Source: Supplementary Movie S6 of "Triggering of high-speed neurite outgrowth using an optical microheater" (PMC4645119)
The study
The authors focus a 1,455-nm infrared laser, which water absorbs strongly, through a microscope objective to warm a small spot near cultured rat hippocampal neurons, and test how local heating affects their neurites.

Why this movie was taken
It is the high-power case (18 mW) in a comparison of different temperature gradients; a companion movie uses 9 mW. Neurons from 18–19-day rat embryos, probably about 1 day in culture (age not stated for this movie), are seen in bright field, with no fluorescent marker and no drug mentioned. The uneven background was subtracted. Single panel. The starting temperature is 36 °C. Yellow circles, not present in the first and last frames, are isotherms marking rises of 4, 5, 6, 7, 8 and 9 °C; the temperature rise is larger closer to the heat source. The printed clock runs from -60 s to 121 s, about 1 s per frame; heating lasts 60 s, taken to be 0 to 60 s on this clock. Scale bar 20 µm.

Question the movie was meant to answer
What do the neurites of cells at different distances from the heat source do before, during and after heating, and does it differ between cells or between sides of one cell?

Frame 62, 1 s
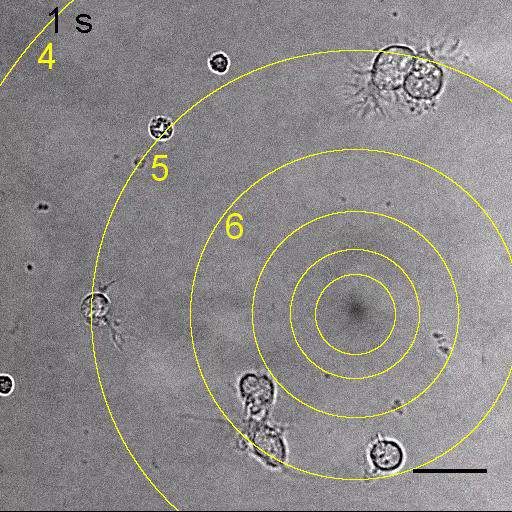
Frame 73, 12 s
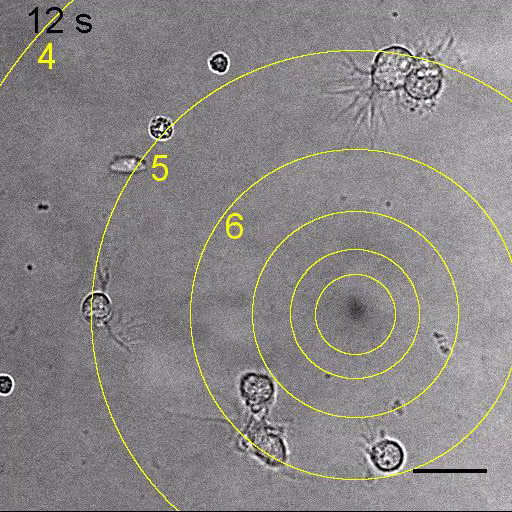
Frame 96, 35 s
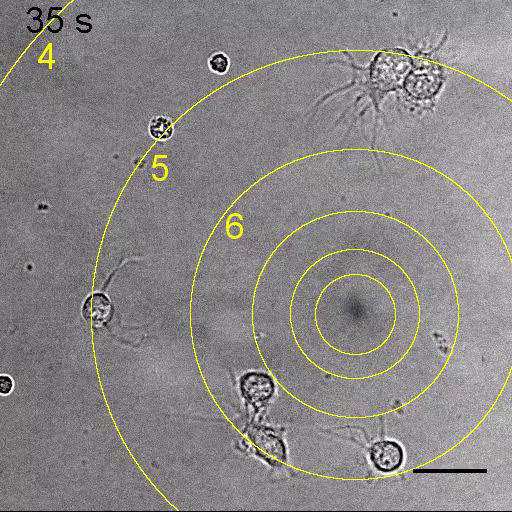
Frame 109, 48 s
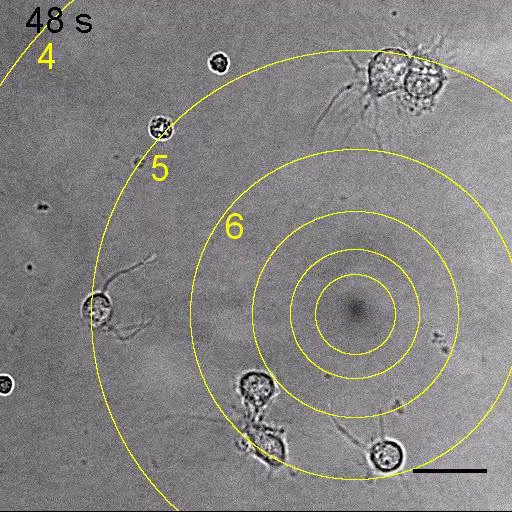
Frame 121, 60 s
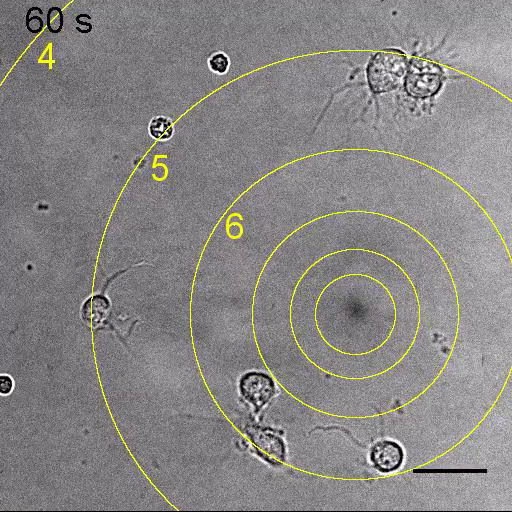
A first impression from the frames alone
Heated outgrowth is biased toward the source although a soma spans only a fraction of a degree. Seen: the touching pair's long processes leave its source-facing side, the lone neuron's upper process curves sourceward, and the rounded neuron first sprouts on its heat-facing flank. Isotherm spacing implies about 0.3-0.6 °C across a soma. Inference: either cells read a very shallow difference, growing tips amplify it as they enter warmer water, or inward flow steers weakly attached tips. Far-side growth on some cells means the bias is incomplete.

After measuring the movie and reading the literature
Heated neurons sprout mostly toward the warm spot
When a spot near young neurons is warmed for a minute, two of six measured cells clearly gain processes on the sides facing or flanking the spot and not behind, but mostly where they already had them, and the source paper has already counted and published such a bias.

The first reader saw neurites favour the heated side although each soma spans only a fraction of a degree. The temperature figure is right: isotherm radii and scale bar give about 0.3-0.6 °C across a 9-12 µm soma. The bias is real but partial. Of six somata measured, two show a clean gain on the near and lateral sides and none behind: the lone neuron (near 7 to 26, side 6 to 20, far 2 to 2 µm²) and the left soma of the top pair (37 to 59, 11 to 25, 14 to 13). Their near gains persist after heating in frames without overlay. The rounded neuron agrees by eye with blurred numbers; one soma shows no near gain, one a small gain, and one is an overlay artefact.

The main result against a steering claim comes from the same measurement. The near share of all process area barely moves in the two clean cells (47 to 54%, 60 to 61%), because their protrusions were already on near or lateral flanks and growth began there. This movie alone cannot separate heat-directed growth from inherited polarity.

Water also flows inward: two floating bodies ran to the source at 5-10 µm/s. One process swept sourceward as a whole shaft and one began bending aside just after laser-off. But another branch folded before laser-off, motion shows no clean on or off peak, and heated processes in S8 grew away from the source. Flow is a possible steering aid, not the driver; its effect on angle is untested.

Across five other movies, three lean sourceward. In S1 the near share rose from about 26 to 48%, though far growth also appeared; in S7 one of four somata gained clearly; S2 was judged by eye. S5 and S8 are mixed.

The source paper already reports the bias: 75 of 116 neurites toward the source, against 59 and 59 before. Figure 2a is this movie, and its text invokes independent local sensing. Figure S6 excludes flow as a cause of length, not angle. PMC4962095 reports guidance by about 0.1 °C across a growth cone, as repulsion.

Best reading, inferred: local heat-triggered extension of existing processes (about 0.5). Nothing new remains beyond an untested flow-angle question.

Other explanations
1) Inflow steers weakly attached processes (about 0.25 as a contributor, under 0.1 as sole cause). FOR: inflow of 5-10 µm/s; whole-shaft sweep in one process; the rounded neuron's upper process begins to bend aside in the first frame after laser-off (121-124). AGAINST: the lone neuron's lower branch begins folding at frames 120-121, before the spot goes out at 122; its upper process grew across the inflow for about 10 s; frame-to-frame motion has no clean on or off peak; S8 processes grow against inflow; the pair's longest process stays put after cooling. Flow alone does not lengthen neurites (paper, n = 8); angle was not reported.
2) Pre-existing polarity alone (about 0.3 in this movie). FOR: near share is almost unchanged in both clean cells. AGAINST: S1's near share rises; the paper's pooled directions go from 59/59 to 75/41.
3) Active gradient sensing across soma or growth cone (about 0.1). Not tested here; PMC4962095 reports responses to about 0.1 °C across a growth cone, but as repulsion.
4) Artefact of drift, overlay or selection. Excluded as sole cause in the lone neuron and left soma: gains persist in overlay-free frames 150-180 and drift is at most 0.5 px. Selection of cells is not excluded.

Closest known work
PMC4645119 (source; opened): same directional bias with angle statistics on 116 neurites, plus a flow control of length. Left over: only the explicit 0.3-0.6 °C per-soma figure (derivable from its Fig. 1c) and flow-only angles, neither of which makes a new finding.
PMC4962095 (opened in passages): gradients of about 0.1 °C across a growth cone (≤5 °C/mm) guide cortical axons through TRPV1 and calcium. Same: a very shallow thermal gradient gives direction. Different: repulsion, other cells and heating geometry.
PMC11082174 (search opening only, not opened): infrared-laser intracellular heating and PC12 differentiation; no direction in the part seen.

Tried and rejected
Near gain of the upper soma of the lower pair (1.7 to 17.1 at once, 1.7 after): overlay compression. Far gain of the top cell in S7: drifting debris. Snapping of processes with flow on and off: lone flank motion is high in frames 119-124 but rises before laser-off; no onset peak. Early circle fits used a wrong centre, replaced by a check. Two searches on flow-directed growth found nothing that tests direction under convection. Not run: per-process tip angles and flow-only angles in S8.

